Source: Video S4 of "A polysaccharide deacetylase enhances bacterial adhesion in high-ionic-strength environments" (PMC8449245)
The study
The authors compare a marine bacterium, Hirschia baltica, with its freshwater relative Caulobacter crescentus. Both make a holdfast, an adhesin at one cell pole. In H. baltica the opposite pole makes a stalk from which new motile swarmer cells bud. The authors delete or alter genes for enzymes thought to modify the holdfast, including hfsH, which encodes a predicted polysaccharide deacetylase.

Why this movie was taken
To watch live H. baltica ΔhfsH (hfsH deleted) at a glass surface; a separate movie shows wild type. Exponential-phase cells mixed with AF488-WGA were injected into a 10 µm high microfluidic chamber and the flow was turned off. Single panel, phase contrast (cells) merged with fluorescence; green is AF488-WGA, a lectin that binds N-acetylglucosamine in holdfast polysaccharide. Images were collected every 20 s for 5.5 h; the file has only about 99 frames, so the interval between them is uncertain. No clock or scale bar is visible.

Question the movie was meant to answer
In this mutant, is there any lectin-labelled material, where is it and what form does it take over time, and how do cells behave at the glass?

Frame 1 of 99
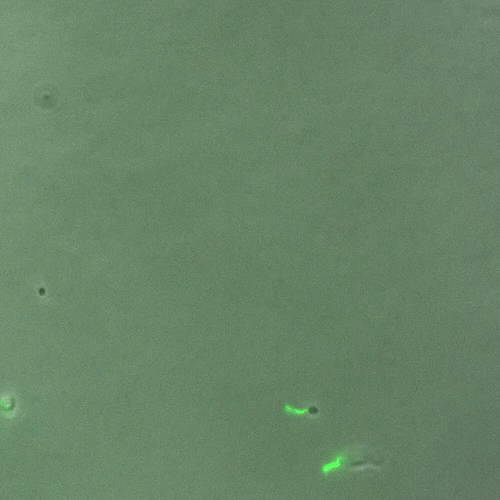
*Hirschia baltica* normally holds itself to a surface with a holdfast, a polysaccharide-based adhesin exported at one pole, while the opposite pole grows the stalk from which motile daughters bud. HfsH is predicted to remove acetyl groups from the holdfast's N-acetylglucosamine. In *Caulobacter*, related work shows that losing this enzyme weakens both the holdfast's cohesion and its grip on surfaces, probably because the exposed amines help the polymer stick to itself and to its anchors. AF488-WGA binds N-acetylglucosamine, so it should still report polysaccharide secreted without HfsH, although its brightness does not measure adhesion. With the flow off, the movie tests whether that polymer stays compact at the pole and tethers the cell.

The mutant is already exporting polysaccharide. One oval cell carries a curved, labelled thread about two cell lengths long from one end, rather than the compact polar spot typical of a holdfast. A thicker labelled strand lies beside a blurred cell nearby, and a cell at the field's edge has diffuse label, while two other bodies show none. The thread may be poorly cohesive holdfast drawn out from the pole, perhaps by earlier flow or slow spreading. One frame cannot show whether it is growing, or whether it anchors the cell to the glass.

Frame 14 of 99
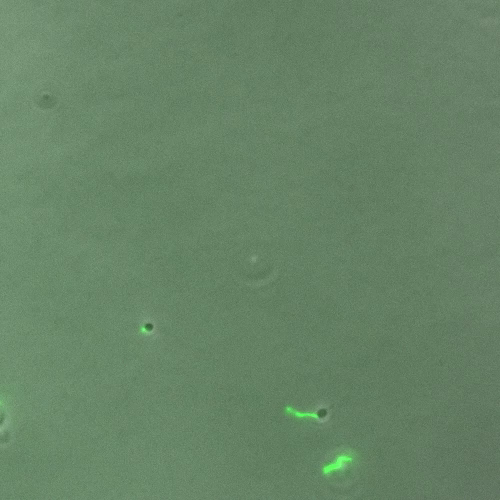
The mutant is exporting polysaccharide during the movie, and new polymer appears to be added at the cell pole. The thread's far end and its bend stay in place while the cell shifts roughly one cell length away, with fresh lectin-labelled material filling the gap. Stretching would tend to straighten and move the older part, so my earlier idea of flow drawing the thread out now looks less likely. The far end probably sticks to the glass, and the cell either drifts as it secretes or is pushed along by its own polymer.

A second cell shows a start: it settles at the glass by frame 5 without visible label, then gains a faint polar spot around frame 10 that brightens by frame 14. That order fits secretion triggered by surface contact, as known in *Caulobacter*, though developmental timing could also explain it. The thick strand has lengthened at one end too. Another unlabelled cell left early, so not every contact holds.

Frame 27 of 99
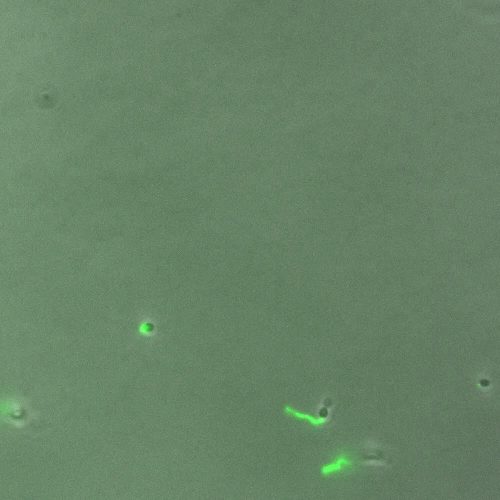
The thread-bearing cell keeps secreting while it begins to reproduce. A small body grows from its side opposite the thread by about frame 23 and is larger at frame 27, as expected for a stalk-borne bud. The mutant can therefore apparently bud without a compact holdfast. The thread's far end still holds its place and the cell barely moves, but the newer stretch bows aside and lengthens. Polymer added between two near-fixed points would do this, although pivoting of the cell contributes.

The second cell's polar spot expands steadily into a patch overlapping about half the body, with no thread yet; perhaps polymer is spreading beneath it. A newcomer lands unlabelled by frame 21 and shows a faint spot at one end by frame 27, again contact before detectable polymer.

Beside the thick strand, the blurred cell swings while the strand's far end stays put. It is probably tethered by out-of-focus polymer, so the material can stick to glass without holding its cell close.

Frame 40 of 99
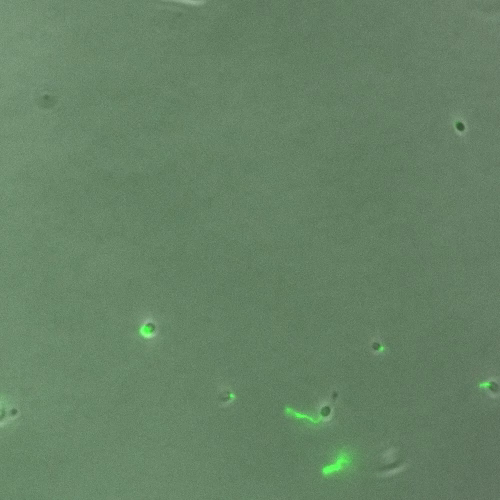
The thread-bearing cell has apparently completed one budding cycle and begun another. Its bud is gone by frame 28, presumably released as a swarmer, and by about frame 38 a small body reappears on the same side, set off by a gap a thin, unresolved stalk could span. Its thread no longer lengthens visibly, so this cell has probably slowed or stopped adding to it.

Younger arrivals repeat its earlier history. The newcomer that landed near frame 20 turns its polar spot into a short strand: the far tip stays put while the cell shifts about one body length away. This strengthens the case for surface-stuck polymer with new material added at the pole. Three more cells land at frames 28, 32 and 34 without detectable label. The first two have polar spots by about frame 36 and the third, far from the others, shows a faint one by frame 40, so label again follows contact. The first appears in the same frame that the bud disappears, about eight body lengths from the mother, so it could be her daughter, but its path is unseen. Another visitor at frame 31 is gone by frame 32.

The second cell's patch enlarges slightly without forming a thread, so the polymer's form varies between cells.

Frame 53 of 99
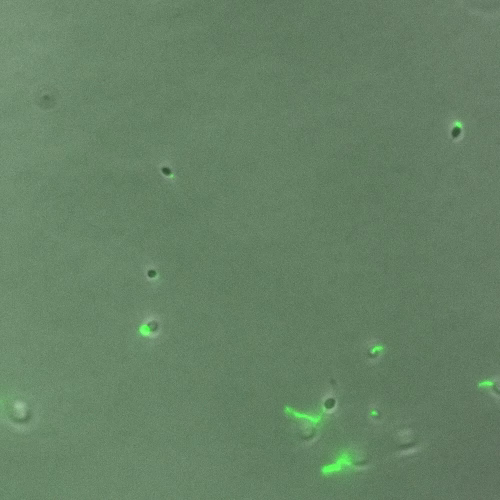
The thread-bearing cell completes a second budding cycle: its bud enlarges by frame 42, is gone by frame 44, and a faint new body appears on the same side by frame 53. Between frames 40 and 44 she swings nearly a body length away while the thread's far end holds, and the near arm of the thread swings with her and lengthens slightly. Most of this is pivoting on a flexible tether, with at most a little new polymer.

Polymer does not guarantee attachment. One cell that had carried a polar spot since about frame 36 loses focus by frame 40. By frame 42 both cell and label are gone and nothing remains on the glass, so here the polymer's own grip on the surface probably failed. A blurred body appears beneath the thread by frame 45 and stays; it may be this cell or a daughter snagged on sticky polymer, but its path is unseen.

Younger cells keep secreting. One spot becomes a short curved strand while its outer end barely moves, and the spot on the cell farthest from this group grows as its body backs away. A cell landing by frame 45 gains label by about frame 49, and two landing by frame 49 show faint polar spots by frames 50 and 53, again contact before detectable polymer. The second cell's patch now sits beside its body, so spreading beneath it looks less likely than pivoting around polymer stuck to the glass.

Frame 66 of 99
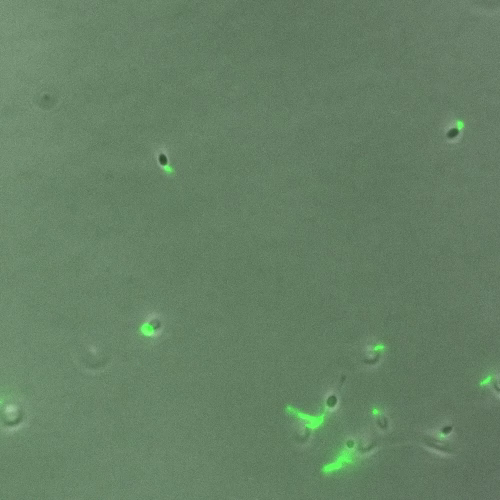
The thread-bearing cell completes a third budding cycle: its bud enlarges by frame 57, is gone by frame 58, and a new one is visible by frame 66. Releases by frames 28, 44 and 58 are nearly evenly spaced, so reproduction runs steadily on a loosely held mother. The second cell probably buds too, since its body extends away from its patch by frame 62 and is short again by frame 64.

The thread thickens and bulges at its bend, toward the blurred body beneath it, while the mother barely moves. That body is probably a cell adding its own polymer, which would build a shared, branching mass.

Contact again precedes detectable label. One of the frame-49 arrivals now has a short strand, having backed off about a body length from its nearly stationary outer end. The other had only a faint spot and at frame 54 both cell and label are gone, a second loss that leaves nothing visible on the glass. A cell landing by frame 60 has a faint polar spot by about frame 64 and a clearer one by frame 66. Another landing beside the thick strand at frame 60 cannot be scored against its glow.

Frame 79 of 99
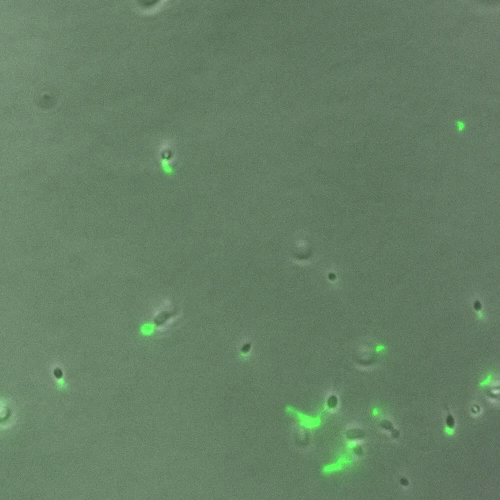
The polymer can stick to glass without keeping hold of its maker. The cell farthest from the thread-bearing group starts to lose focus in frames 69 to 70 and is gone at frame 71, while its labelled patch stays in place through frame 79. The break therefore lies at or near the cell, between holdfast and envelope or within the polymer close to the pole. This is the reverse of the earlier losses, in which label vanished with the cell, so either end of the bond can fail. In *Caulobacter*, cells without HfsH also shed weakly cohesive holdfast material (PMC5362036). Elsewhere a cell lifts out of focus as its strand lengthens, and another body is separated from its spot by an unlabelled gap, so their links are probably thin or loose.

The thread-bearing mother releases a fourth bud by frame 72, keeping her rhythm. Another cell looks two-lobed by frame 79, probably budding.

More cells arrive and repeat contact before detectable label: one landing by frame 67 has a clear polar spot by frame 74, and those landing by frames 72 and 74 have one by about frame 77. The cell that came down beside the thick strand at frame 60 now shows a spot of its own by frame 72. A visitor at frame 73 leaves by frame 74 with no visible label, so the mutant loses cells both before and after polymer appears.

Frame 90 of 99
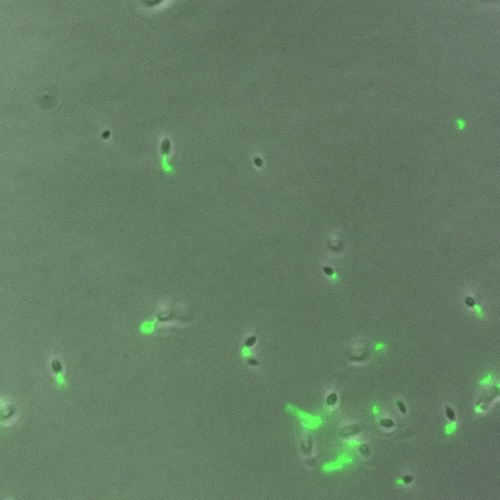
The mutant's basic body plan is intact: holdfast polymer at one pole, stalk and bud at the other. One cell with a bright polar patch carries a thin projection from the opposite end at frame 79; a bud sits there by frame 85 and is gone by frame 88, while its patch stays. The two-lobed cell loses its bud by frame 83 and then shows a thin projection, probably its stalk. The thread-bearing mother releases a fifth bud by frame 86, 14 frames after the last, although from frame 82 her link to the thread is dimmer. A thin or out-of-focus connection may still hold her.

One cell can change the form of its polymer. The second cell, long attached to a rounded patch, backs away from about frame 82 and draws out a narrow labelled neck. Elsewhere two cells unlabelled at frame 79 have clear polar polymer by frame 90, and a neighbour's spot has lengthened into a strand. The cell that lifted out of focus has returned, still on its strand, so its tether was loose rather than broken.

At frame 90 a newcomer sits directly against another cell's bright patch, so polymer may catch passing cells, although chance or a daughter settling nearby would look the same. The abandoned patch remains empty on the glass. Two other arrivals from frame 89 are still unlabelled, and a visitor at frame 86 left by frame 87.

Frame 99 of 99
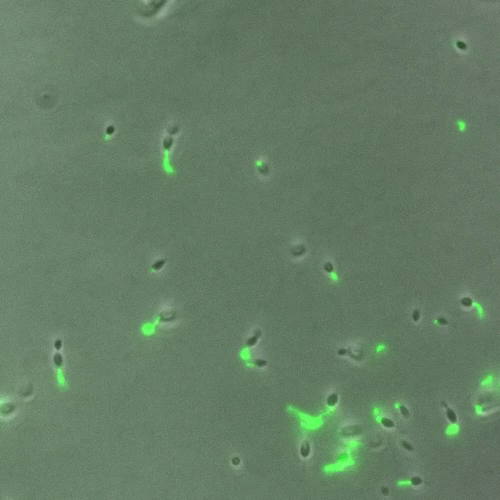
The population ends the movie still secreting and still dividing. Both arrivals unlabelled at frame 90 now have polar polymer, detectable by about frames 93 to 95. A cell landing by frame 91 is faintly labelled by frame 94, one landing at frame 96 is labelled by frame 98, and one landing at frame 93 is only faintly labelled at frame 99, so the lag after contact varies. The last few to land are still unlabelled.

The thread-bearing mother grows a sixth bud, absent in frame 99, and from about frame 95 label at her pole and along her link becomes brighter than before it dimmed. Focus may explain part of the earlier fading, but this brightening suggests that she is adding polymer at the pole again. The blurred body beneath her thread proves to be a living cell: it carries a bud at frames 91 to 94, loses it by frame 95, and comes into focus still beside the shared mass.

Buds enlarge opposite the polymer on several cells, including one separated from its first spot by a gap. Strands lengthen as two bodies back away. One belongs to the cell that landed on a neighbour's patch, which now has label at its own pole, while the abandoned patch stays put. Together this suggests that ΔhfsH cells make polymer that often sticks to glass, spreads into threads and holds cells loosely, probably through weak cohesion or anchoring. Attributing that to HfsH requires the wild-type movie.

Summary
*H. baltica* ΔhfsH cells land on glass, secrete N-acetylglucosamine-containing polymer from one pole, and bud from the other. One cell already bears a labelled thread at frame 1. By frame 27 the thread is longer, its far end unmoved, which suggests that old polymer sticks to glass while new polymer is added at the pole. Several cells land without visible label and then gain a polar spot (landing at frame 4, clear label by about 10; landing at 20, label by 26; landing at 45, label by about 49). Polymer becomes a patch on some cells and a strand on others as their bodies back away, and the second cell draws a labelled neck out of its patch after frame 82. The thread-bearing mother has released buds by frames 28, 44, 58, 72, 86 and 99. Holding is imperfect in two ways. Two labelled cells vanish together with their label (by frames 42 and 54), and another is gone at frame 71, leaving its patch in place through frame 99. By then many cells carry polymer and several are budding. If frames evenly span 5.5 h, each is about 3.3 minutes, or ten of the 20 s intervals, but this is uncertain.

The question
The movie answers clearly that lectin-labelled material is present, polar and changing: it begins as spots and becomes patches or strands (frames 1, 27, 53, 79, 99). It answers partly how cells behave. Many stay for long periods, some while shifting or lifting out of focus. Some visitors leave within a frame or so, unlabelled. Among labelled cells that leave, two leave nothing visible on the glass, so the polymer's grip on the surface probably failed; one leaves its polymer behind, so its link to the cell failed. Weak cohesion and weak anchoring to the envelope both fit the latter, and the movie cannot separate them. In the companion wild-type movie, cells keep compact, rounded deposits that grow beneath them, and none of the labelled deposits followed is lost. That supports a role for HfsH in holding the polymer together and in place, but assigning it firmly needs complementation. Lectin brightness does not measure acetylation or adhesion strength: the abandoned patch's label rises by about a fifth with no cell attached.

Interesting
1. The mother buds every 13 to 16 frames (roughly 43 to 53 minutes if evenly spaced), so loose tethering apparently does not disrupt her cycle. I am fairly confident of the rhythm, but it comes from one cell. Timing many mutant and wild-type mothers at known intervals would test it.

2. Label appears about one to six frames after landing (roughly 3 to 20 minutes if evenly spaced). In *Caulobacter*, swarmers that meet a surface can settle permanently within seconds (PMC6581867), and holdfast is also made on a developmental schedule without contact (PMC12607857). The lag here could reflect contact-triggered secretion that slowly builds to a detectable level, or development in cells of different ages. The order is well supported, the trigger is not. Tracking newborn swarmers with and without surface contact, including flagellar or pilus mutants, would separate these.

3. Polymer may become shared: a cell arrives against a neighbour's patch at frame 90 and then has label at its own pole, and a mass builds between the mother and a budding cell beneath her thread. Yet the abandoned patch gains no cell. Wild-type cells also cluster on common deposits, so sharing does not by itself require loss of HfsH. Sticky polymer could capture neighbours, or daughters could land nearby. I am unsure which. Mixing differently labelled strains and adding swarmers to cell-free holdfasts would test capture.

